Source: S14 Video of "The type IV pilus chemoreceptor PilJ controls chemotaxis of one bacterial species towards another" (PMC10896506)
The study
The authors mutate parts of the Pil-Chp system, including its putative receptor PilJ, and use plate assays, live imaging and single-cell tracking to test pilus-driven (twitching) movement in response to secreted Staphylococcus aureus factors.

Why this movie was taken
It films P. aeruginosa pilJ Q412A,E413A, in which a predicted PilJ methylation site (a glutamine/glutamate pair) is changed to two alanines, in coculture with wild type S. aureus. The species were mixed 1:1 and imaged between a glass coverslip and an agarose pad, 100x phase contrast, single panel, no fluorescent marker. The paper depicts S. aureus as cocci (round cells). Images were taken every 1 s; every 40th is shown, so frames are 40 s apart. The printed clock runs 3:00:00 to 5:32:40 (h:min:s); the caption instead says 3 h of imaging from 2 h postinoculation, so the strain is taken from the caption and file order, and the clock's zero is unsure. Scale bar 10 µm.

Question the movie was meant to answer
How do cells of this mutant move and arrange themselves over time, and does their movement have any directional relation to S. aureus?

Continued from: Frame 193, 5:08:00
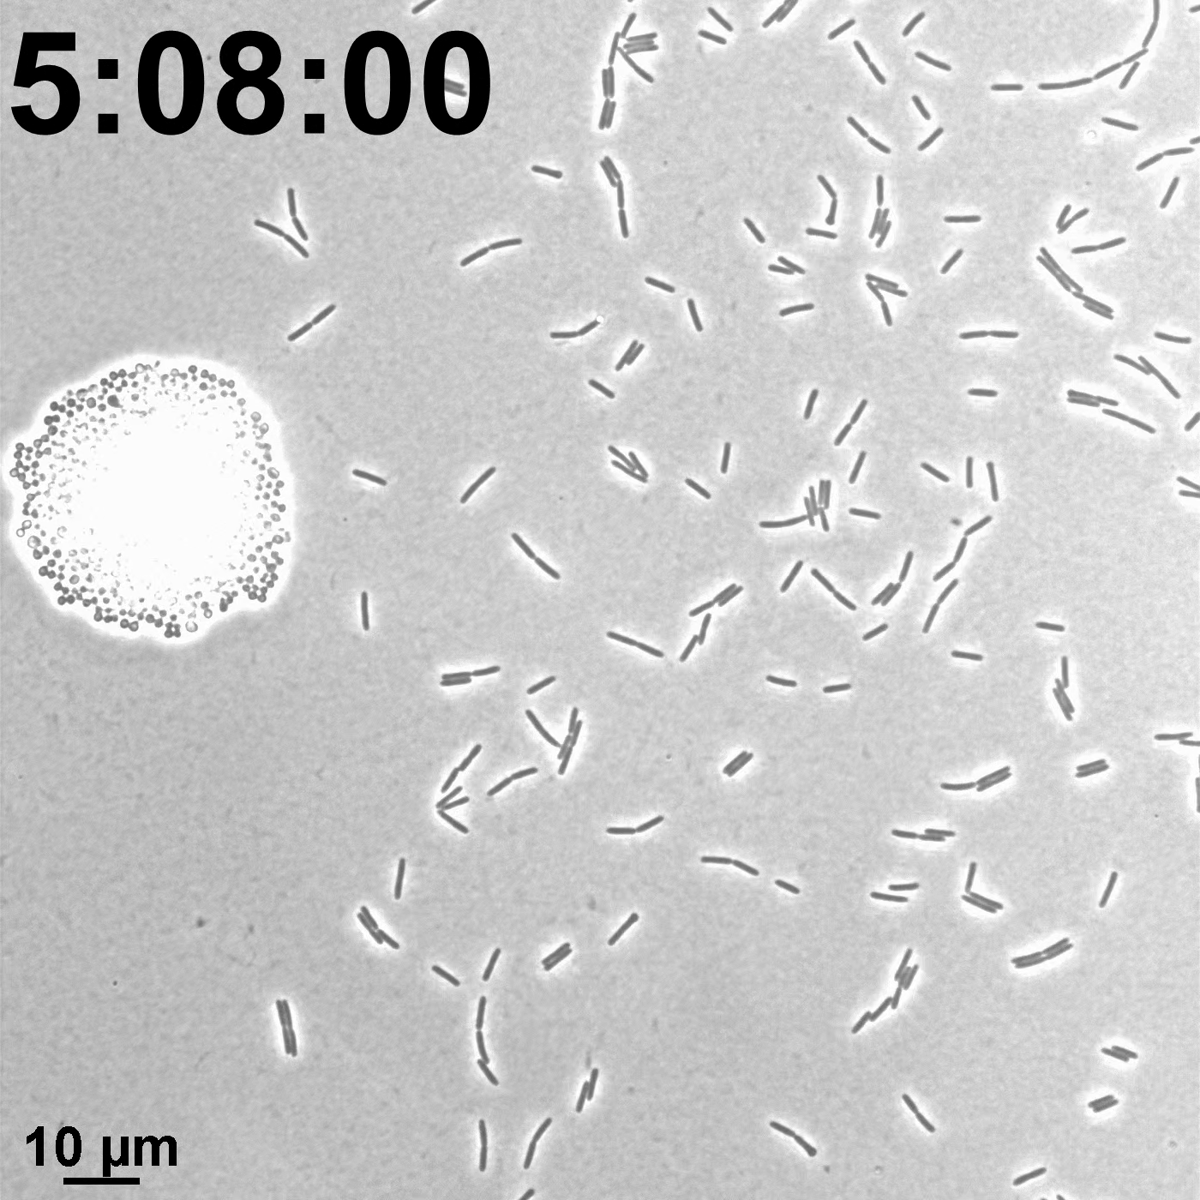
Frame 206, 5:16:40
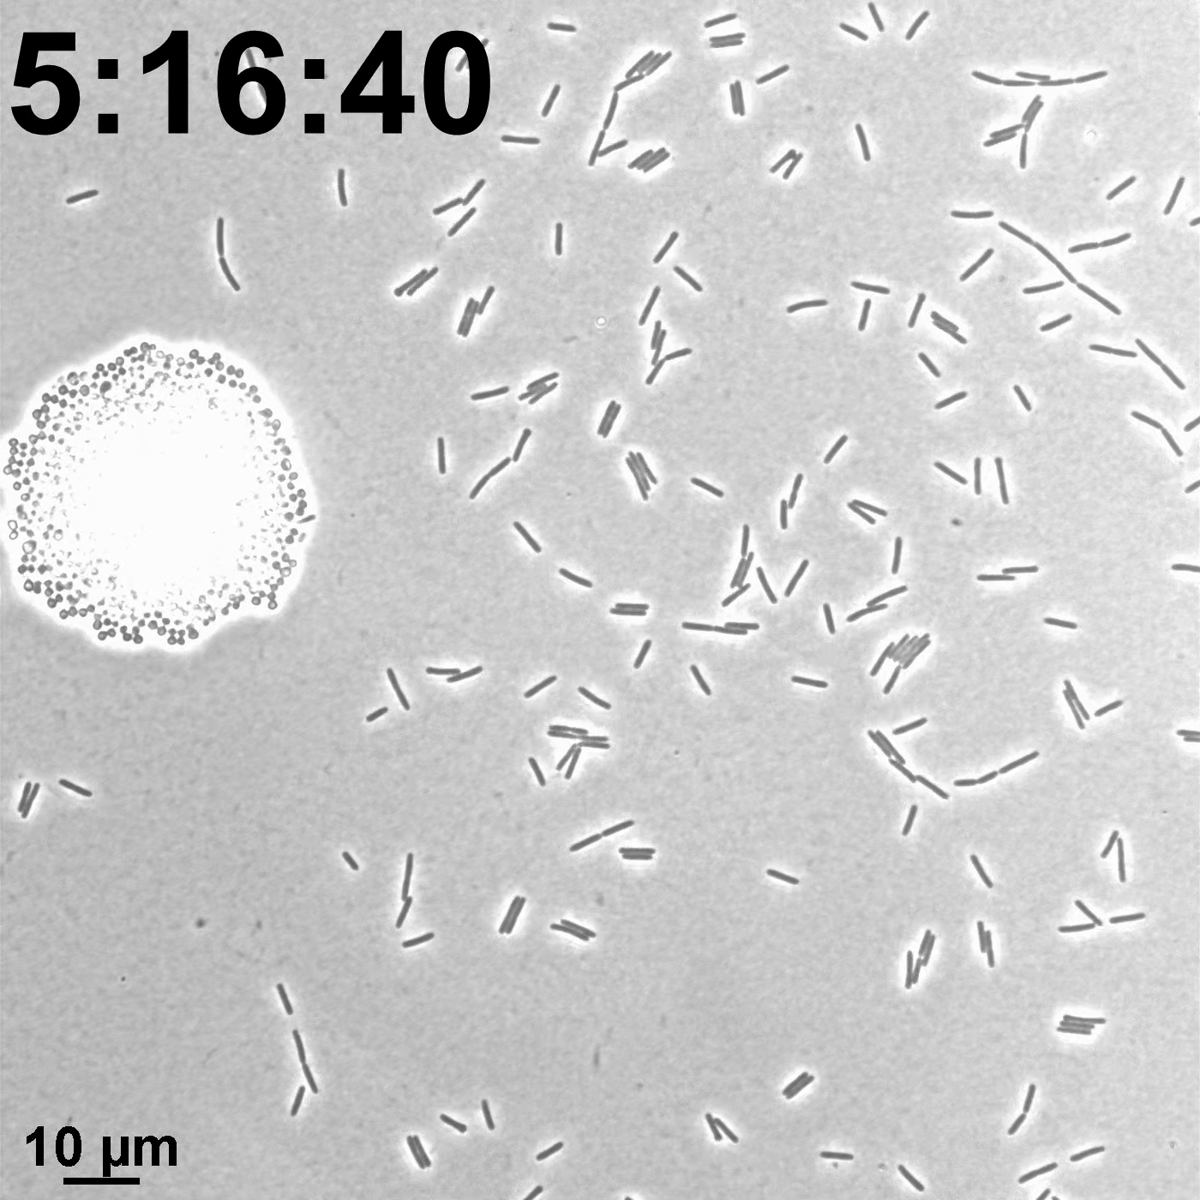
Contact between the *P. aeruginosa* mutant and *S. aureus* now lasts longer, at least for single cells. A short rod about 10 µm away covers roughly 12 µm in under 3 min and abuts the cocci by 5:10:40. Probably the same rod is still there at 5:16:40, having shifted a few micrometres and turned one pole inward. Another touches the upper edge at 5:09:20 but is absent there 80 s later. Directed entry is thus possible, and 6 min of contact suggests adhesion or crowding against the cocci, though no rod clearly goes beyond the outermost cocci.

Others pass it by. A raft from the lower group travels some 50 µm beneath the colony in about 6 min, staying near 20 µm from its edge. Two rods, probably ones that left its track, instead reach the lower margin by 5:12:40, and one or two touch there on and off until about 5:16. A side-by-side pair skirts the upper side, and the second nearby rod backs off to about 20 µm.

The motor, probably pilus retraction, is evidently strong and persistent, so inward bias, not motor power, seems inconsistent. Random encounters with a colony about 20% larger could still explain this contact.

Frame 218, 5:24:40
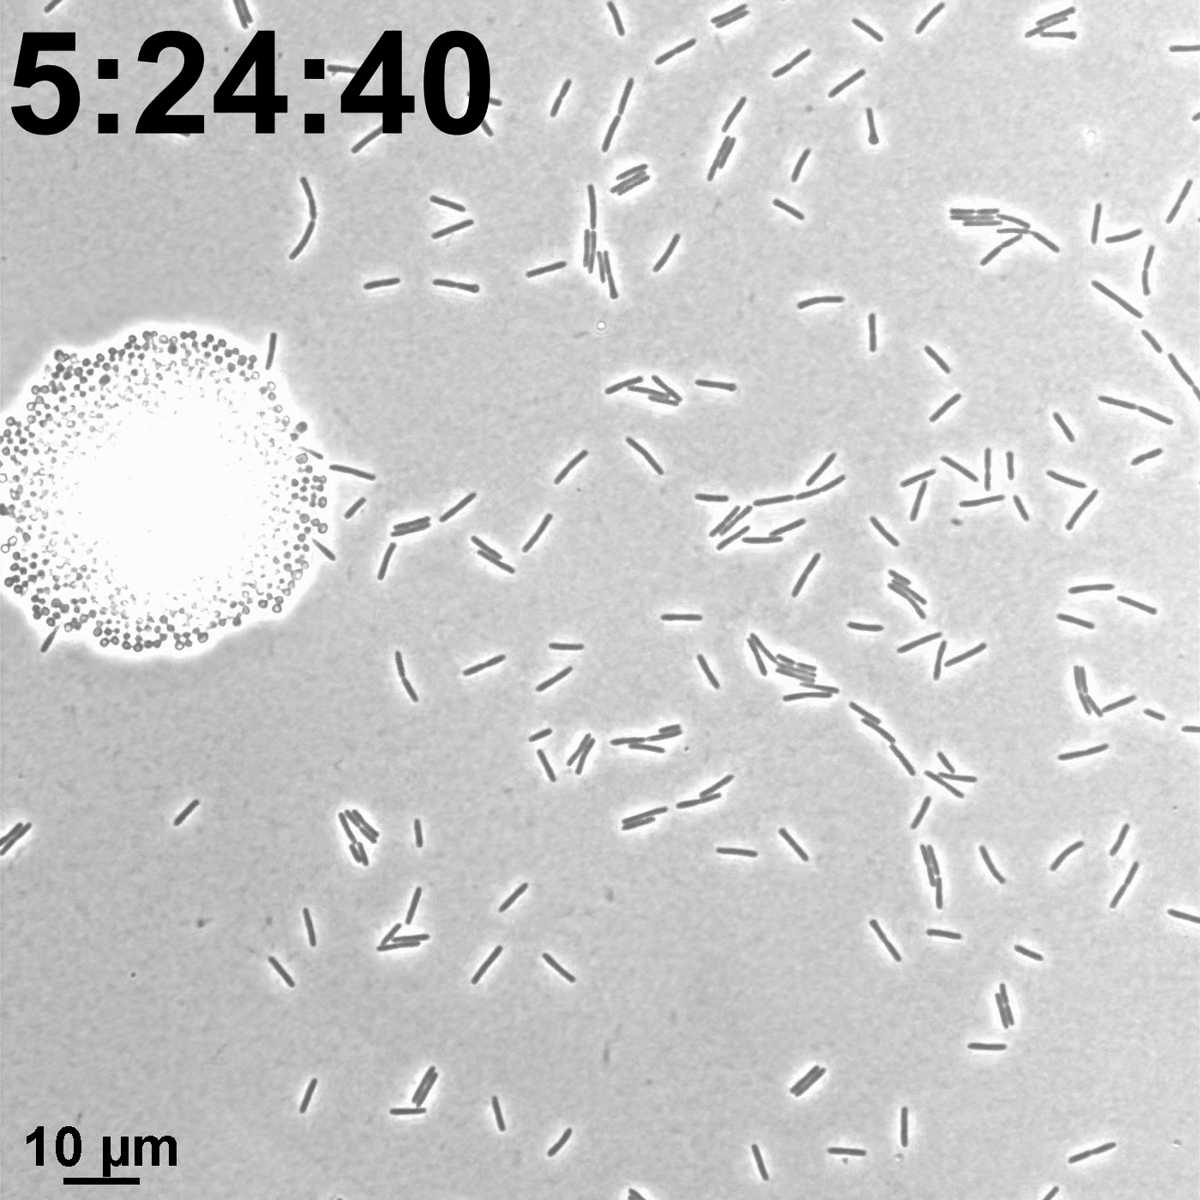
Contact with *S. aureus* becomes more frequent: *P. aeruginosa* rods touching or overlapping the colony rim rise from one to about five. From 5:18:40, several single rods reach the side facing the main population, and by 5:24:40 others touch the upper and far lower margins. Most now point one pole roughly inward, as expected if pili at that pole pulled them in, though cocci growing outward around them could help hold them. Some lie partly among the outermost cocci, but deeper invasion is not visible. Most rods at the rim shift between frames, so many contacts are brief. One spot facing the population, however, holds a pole-inward rod in every frame from about 5:20:40, by one cell or successive ones, so contact can last minutes.

Behind them, about eight rods gather within roughly 35 µm, some still in pairs. Yet a V-shaped pair stays almost still for over 6 min about 28 µm away, and an end-to-end pair pivots some 13 µm out without closing in.

This strengthens the case for residual short-range attraction. However, the crowd is denser and the colony at least 10% larger, so chance encounters with retention at the rim could also explain the accumulation.

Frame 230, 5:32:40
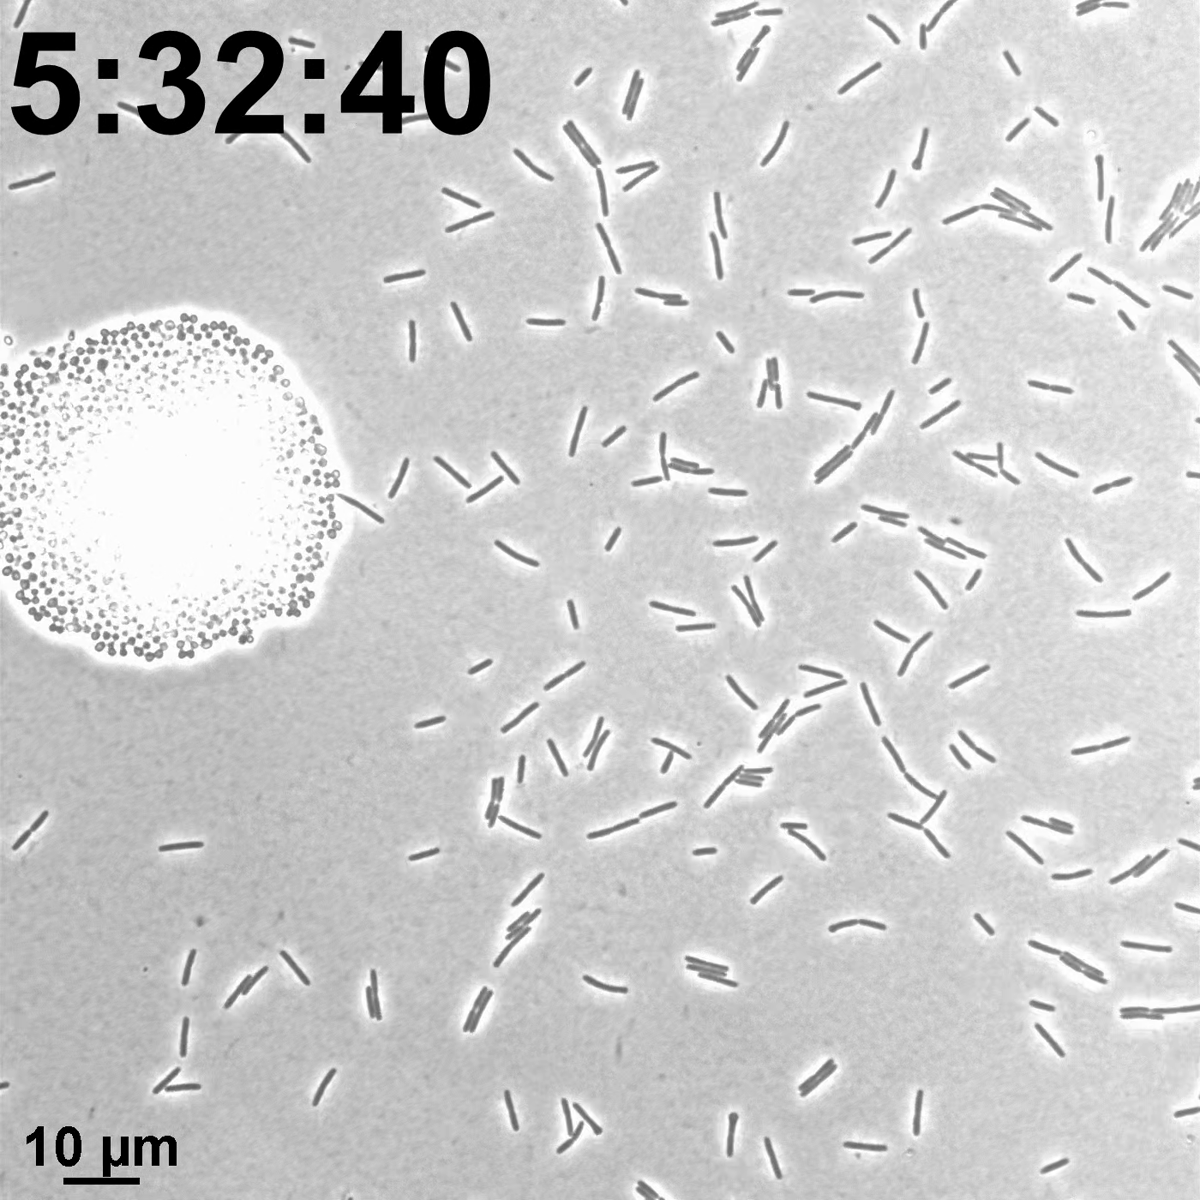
Contact between the *P. aeruginosa* mutant and *S. aureus* proves reversible and mostly brief. About five rods touched the rim, but only one or two still do so 80 s later, and the longest-held spot is empty by 5:27:20. After that usually a single rod is there, changing position and angle between frames. The last one meets the cocci pole-first, perhaps pulled in by pili at that pole.

One rod may get inside for a moment. At 5:25:20 it points pole-first into the far lower margin, and from 5:26:40 to 5:28:00 a rod-length line shows about two rows of cocci inward. It is probably this rod slipped between or beneath the outer cocci, and it then vanishes. No deep or lasting invasion follows.

Behind the rim, rods gather loosely about 20–35 µm out, then scatter within 3 min. An end-to-end pair withdraws from roughly 14 to 24 µm, while the V-shaped pair mainly elongates in place. Farther away, rods form end-to-end chains not aimed at the colony, possibly following shared tracks in the agarose.

The colony gains roughly 15% in area. The build-up of contacts did not last, which weakens the case for retention at the rim. The mutant clearly moves and can reach *S. aureus*, but any attraction is weak or poorly sustained.

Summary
P. aeruginosa* twitches by extending, attaching and retracting polar type IV pili, and in other work the Pil-Chp system, with PilJ as its putative receptor, biases this movement toward secreted *S. aureus* factors [PMC12632253]. At 3:00:00 about two dozen mutant rods lay singly or in rafts, about 60 µm or more from a 12 µm *S. aureus* colony. Within minutes siblings slid past one another, and by 3:03:20 one raft moved together, away from the colony. From 3:22 to 4:21 rods grew, divided and left their rafts, alternating long pauses with runs in varied directions, but none came within about 45 µm of the cocci. A raft crossed that gap by 4:40, then backed off and broke up by 4:57. A rod first reached the cocci at about 5:02, wedged briefly between the outermost ones, and others touched from 5:06:40. One stayed at the rim for about 6 min from 5:10:40. About five touched near 5:24:40, and one or two by 5:26. The colony kept growing to roughly 45 µm, partly out of view by 5:32:40.

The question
Largely answered for this field. The mutant moves and disperses, singly and in rafts, with no consistent relation to *S. aureus* for the first 80 minutes: siblings diverge, rafts turn back, and rods facing the colony grow in place (3:03:20 to 4:20:40). Later, rods approach and touch the cocci (4:40:00 to 5:24:40), but retreats and tangential passes are common, and at 5:32:40 only one rod clearly meets the rim. The paper's other movies help. The same mutant without *S. aureus* (S13) also spreads as small rafts and single cells, so its dispersal need not be a response. Wild type alone (S1) instead grows as a packed group with only a few stragglers. In wild-type coculture (S2) single rods leave a packed raft and dozens line the rim within about half an hour of first contact, although that raft began only about 15 µm away. This mutant shows no such lasting accumulation. Without a flagellum (S15) it still spreads and does not gather at the colony, so pili probably suffice as the motor. Any attraction is therefore weak or poorly sustained. Residual short-range sensing cannot be separated from random spread without finely timed tracks matched to wild type at equal distance and density.

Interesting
1. Neighbouring cells, including probable siblings, differ sharply in motility: some elongate in place while others run tens of micrometres (3:22 to 4:21). This could reflect unequal cAMP or pilus activity after division. The difference is clear, its cause a guess. Tracking lineages with a cAMP reporter and labelled pili would test it.

2. *S. aureus* stays compact and keeps expanding despite touching rods (5:02 to 5:32:40). Rods wedge among the outermost cocci, and one probably slips about two rows in (5:26:40 to 5:28:00), but none stays. In other work, wild type invades and disrupts such colonies using its pili [PMC11389416]. The mutant may fail to invade, or contact may be too brief or late. I am fairly sure of the intact rim, less so of the dense, bright centre. Longer imaging with fluorescent species and a death stain, alongside wild type, would help.

3. Rods often form end-to-end chains, some curved (5:08:00, 5:32:40). Similar chains appear when the mutant is alone (S13), so *S. aureus* is not needed. They could be unseparated daughters, trail followers or cells held by pole contacts. The chains are clear, their origin uncertain. Lineage tracking, membrane dye and pilus-less or exopolysaccharide mutants would distinguish these.

